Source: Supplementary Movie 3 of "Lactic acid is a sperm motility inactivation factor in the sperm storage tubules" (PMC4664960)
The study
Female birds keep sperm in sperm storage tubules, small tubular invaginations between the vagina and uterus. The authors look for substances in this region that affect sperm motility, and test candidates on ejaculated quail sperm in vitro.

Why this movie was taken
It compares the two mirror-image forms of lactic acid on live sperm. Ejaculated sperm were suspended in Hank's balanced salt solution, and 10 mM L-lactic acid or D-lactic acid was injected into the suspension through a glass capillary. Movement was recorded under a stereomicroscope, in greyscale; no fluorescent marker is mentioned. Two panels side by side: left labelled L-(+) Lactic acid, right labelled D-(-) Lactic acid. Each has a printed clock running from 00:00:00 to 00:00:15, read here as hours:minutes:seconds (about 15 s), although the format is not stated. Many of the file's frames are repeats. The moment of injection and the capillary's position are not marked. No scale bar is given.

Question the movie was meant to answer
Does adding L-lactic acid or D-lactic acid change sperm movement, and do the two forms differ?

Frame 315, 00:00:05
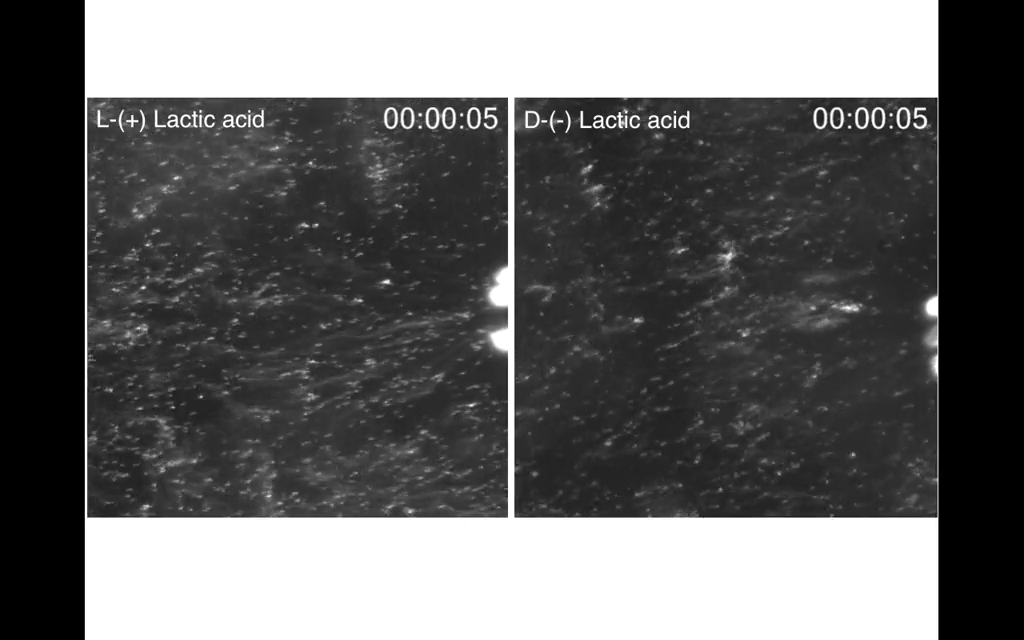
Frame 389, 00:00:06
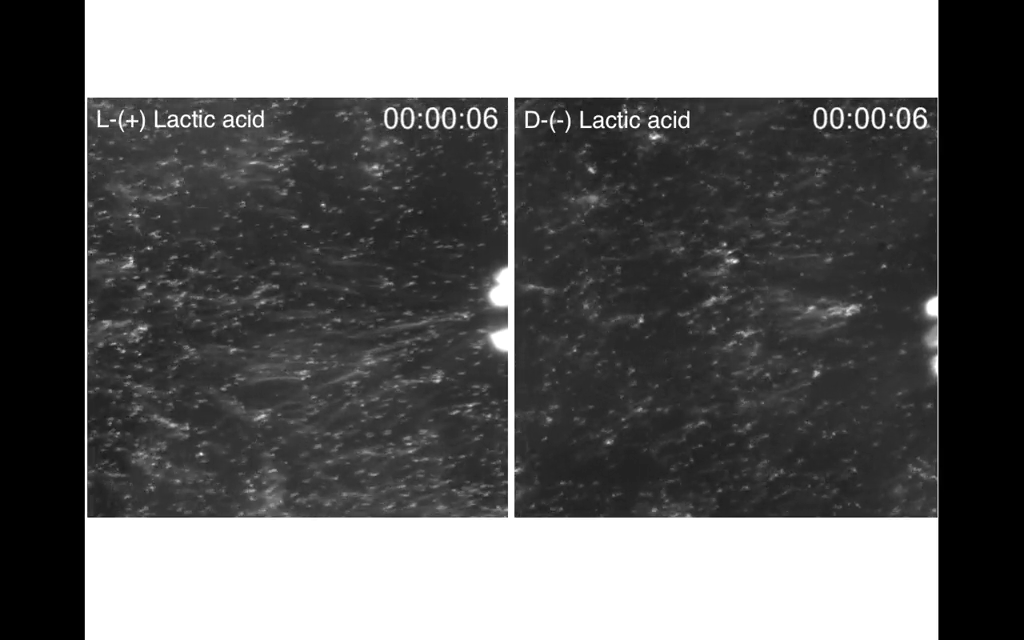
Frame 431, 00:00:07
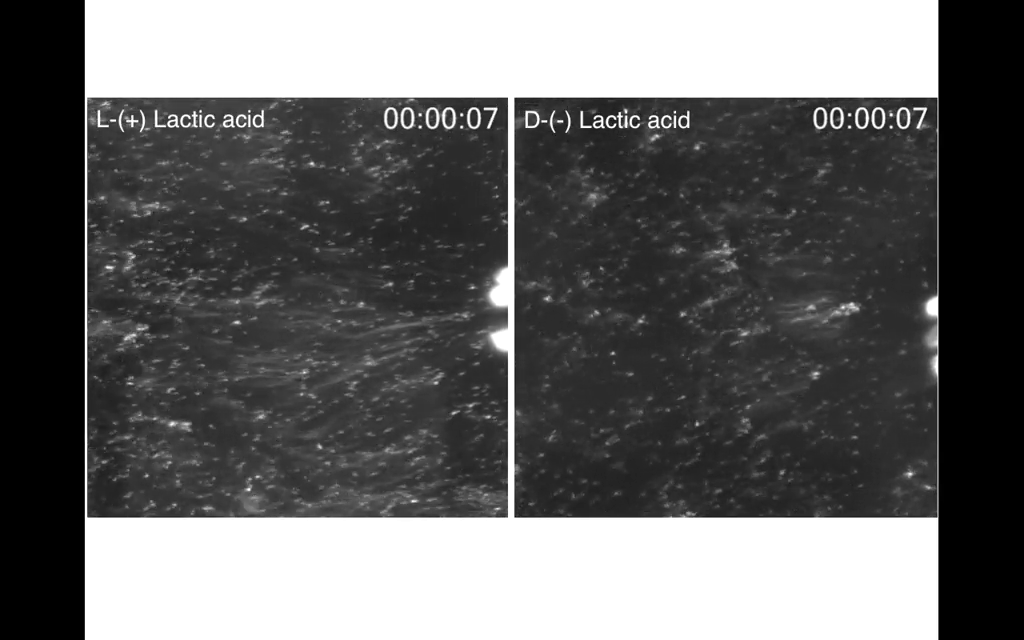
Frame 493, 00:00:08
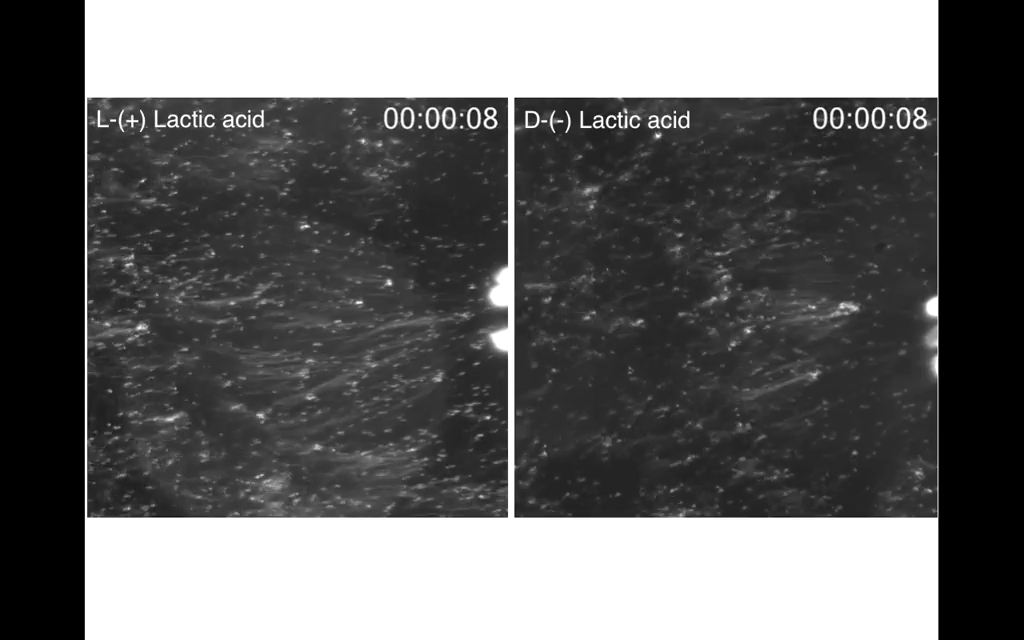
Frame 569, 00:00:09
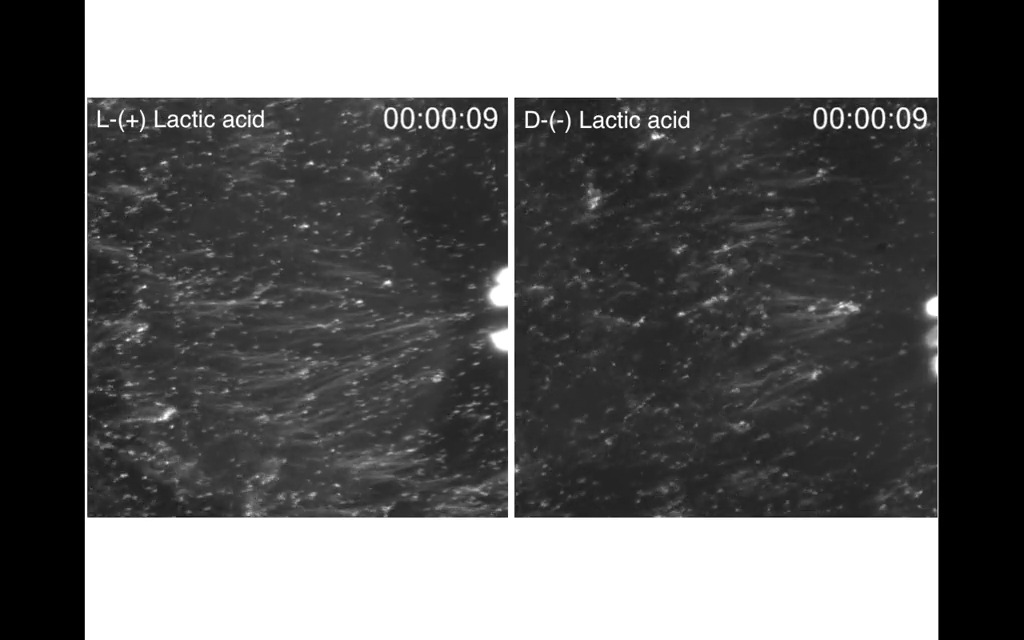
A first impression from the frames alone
The arrest front spreads quickly between about 6 and 9 s, then almost stalls on both sides. The notes put the still zone at about a third of the field's width or less at 6 s. By 9 s it covers about 60% with L and 40% with D, and at the end nearly two-thirds and two-fifths, although stillness reaches farther along the axis of the L mouth. Steadily delivered acid should keep advancing, if more slowly as it spreads over a larger area. An early plateau would fit dilution and buffering balancing delivery, with sperm stopping only inside a critical acidity contour, or it could mean that injection tapered off. A stationary boundary would let sperm motility map a pH threshold directly. The extents are coarse estimates, so the stall is likely but not certain.

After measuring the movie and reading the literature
The acid's sperm-stopping front does not stall at 9 s
In one movie of quail sperm being stopped by lactic acid from a capillary, the edge of the stopped zone keeps advancing for at least three seconds past the proposed 9-second stall in both panels, and only the L-acid panel slows to something close to a halt, after about 12 seconds.

Tests that could not be run come first: local pH, delivery rate and buffer strength were not recorded, there is one recording per acid form, and none of the 4 other movies shows a capillary front. The pH-contour idea therefore cannot be tested here; only the proposed stall can.

The movie shows quail sperm stopping around a capillary delivering L- or D-lactic acid. The first reader saw the stopped zone spread between 6 and 9 s and then nearly stall on both sides. I mapped stillness as local image correlation and found a zone growing from the mouth in 2 of 2 panels. The measure separates suppressed from freely swimming sperm in the paper's other movies (0.68 against 0.14).

To learn what a stall would look like, I built a version in which the sperm outside the 9 s zone keep swimming. At 0.33 s lag the real front gains 4.3-7.8% (L) and 3.2-4.0% (D) of the field per second at 9-12 s; the imposed stall gains -0.05 to 2.9% and -0.9 to 0.2%. The intervals are separate in 6 of 6 settings, one barely. The 9 s stall is therefore absent on both sides.

Measurements against this reading: the 1 s lag cannot tell the two apart at 9-12 s, so I withdraw my use of it there. Ring radius slows to under half in 3 of 8 L and 2 of 8 D settings, though it never stops. Growth decelerates after 9 s in 6 of 6 settings at 0.33 s.

A later slowing is seen in the L panel. At 12-14.5 s its gain matches that of an imposed stall, and its lower-left edge moves no more than about 5 px. The zone has by then reached two field edges, but gain per remaining area also seems to fall, so lack of room may not be the whole cause. Tapering injection, lopsided outflow and a true buffer balance remain untested. D still grows to the end at 1 s lag, less surely at 0.33 s.

The stillness is not drift or codec: the arrested zone has no net displacement while motile regions of the same frames stay active.

The source reports dose- and pH-dependent motility loss and uses this movie only to say D is less inhibitory. It gives no front kinetics. Squid sperm work already reads a pH threshold around acid-loaded pipettes.

Seen: arrest spreading past 9 s. Inferred: ordinary acid spread as the cause. I extend neither beyond these two recordings.

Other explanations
1. Stationary buffer-balanced pH contour on both sides from about 9 s (the reader's idea): about 0.03. Against: a check, 6 of 6 settings at 0.33 s. The pH test itself cannot be run: no dye, metered flow or buffer series.
2. Late L slowing, about 12-14.5 s, because injection tapered or stopped: about 0.4. For: gain per remaining area also falls. Delivery is unrecorded.
3. Late L slowing from a lopsided outflow, current or wall holding the lower-left edge: about 0.3. For: oblique edge. Untested: flow could not be measured in the motile zone.
4. Late L slowing from the zone running out of field only: about 0.2. Partly against: the per-remaining-area gain falls too, but its intervals overlap, and the remaining area is mostly the stationary corner.
5. Late L slowing as a true local acid-buffer balance: about 0.06.
6. Codec or frame-repeat artefact making the zone: about 0.03. Against: motile regions of the same frames stay active and the zone grows from the mouth.
Rivals 2 to 5 concern only the late L slowing and share most of its probability.

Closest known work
PMC4664960 (source, opened): same sperm and acid, motility falls with pH and dose; no spatial front or timing.
PMC5636881 (squid sperm pH-taxis, opened by passages): the nearest outside result. Same: local acid source (acid-loaded pipette), pH-dye imaging, and sperm behaviour read against a pH threshold (about 5.5 for turning). Differs: turning and swarming rather than arrest, gel-loaded pipette, squid.
PMC5898264 (oyster sperm, opened by passages): acidic pH (gonad 5.82) keeps sperm quiescent, bulk assays, no front in the passages read.
What is left: only the unreplicated timing of this one front, which is expected from known chemistry.

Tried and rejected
Earlier claim withdrawn: that the 1 s lag shows D not slowing after 9 s. The synthetic stall also gains area at that lag, so it is not a valid test for 9-12 s. Power-law and linear-then-flat radius fits were indecisive: exponents 0.25-1.05, breakpoints 10-14.5 s, never 9 s; the linear-then-flat fit was as good as or better than the power law in most settings, which favours some late flattening. Ring radii jump where bright clumps sit. Flow mapping in the motile zone failed (low peaks). No scale bar, so no diffusion-constant comparison.

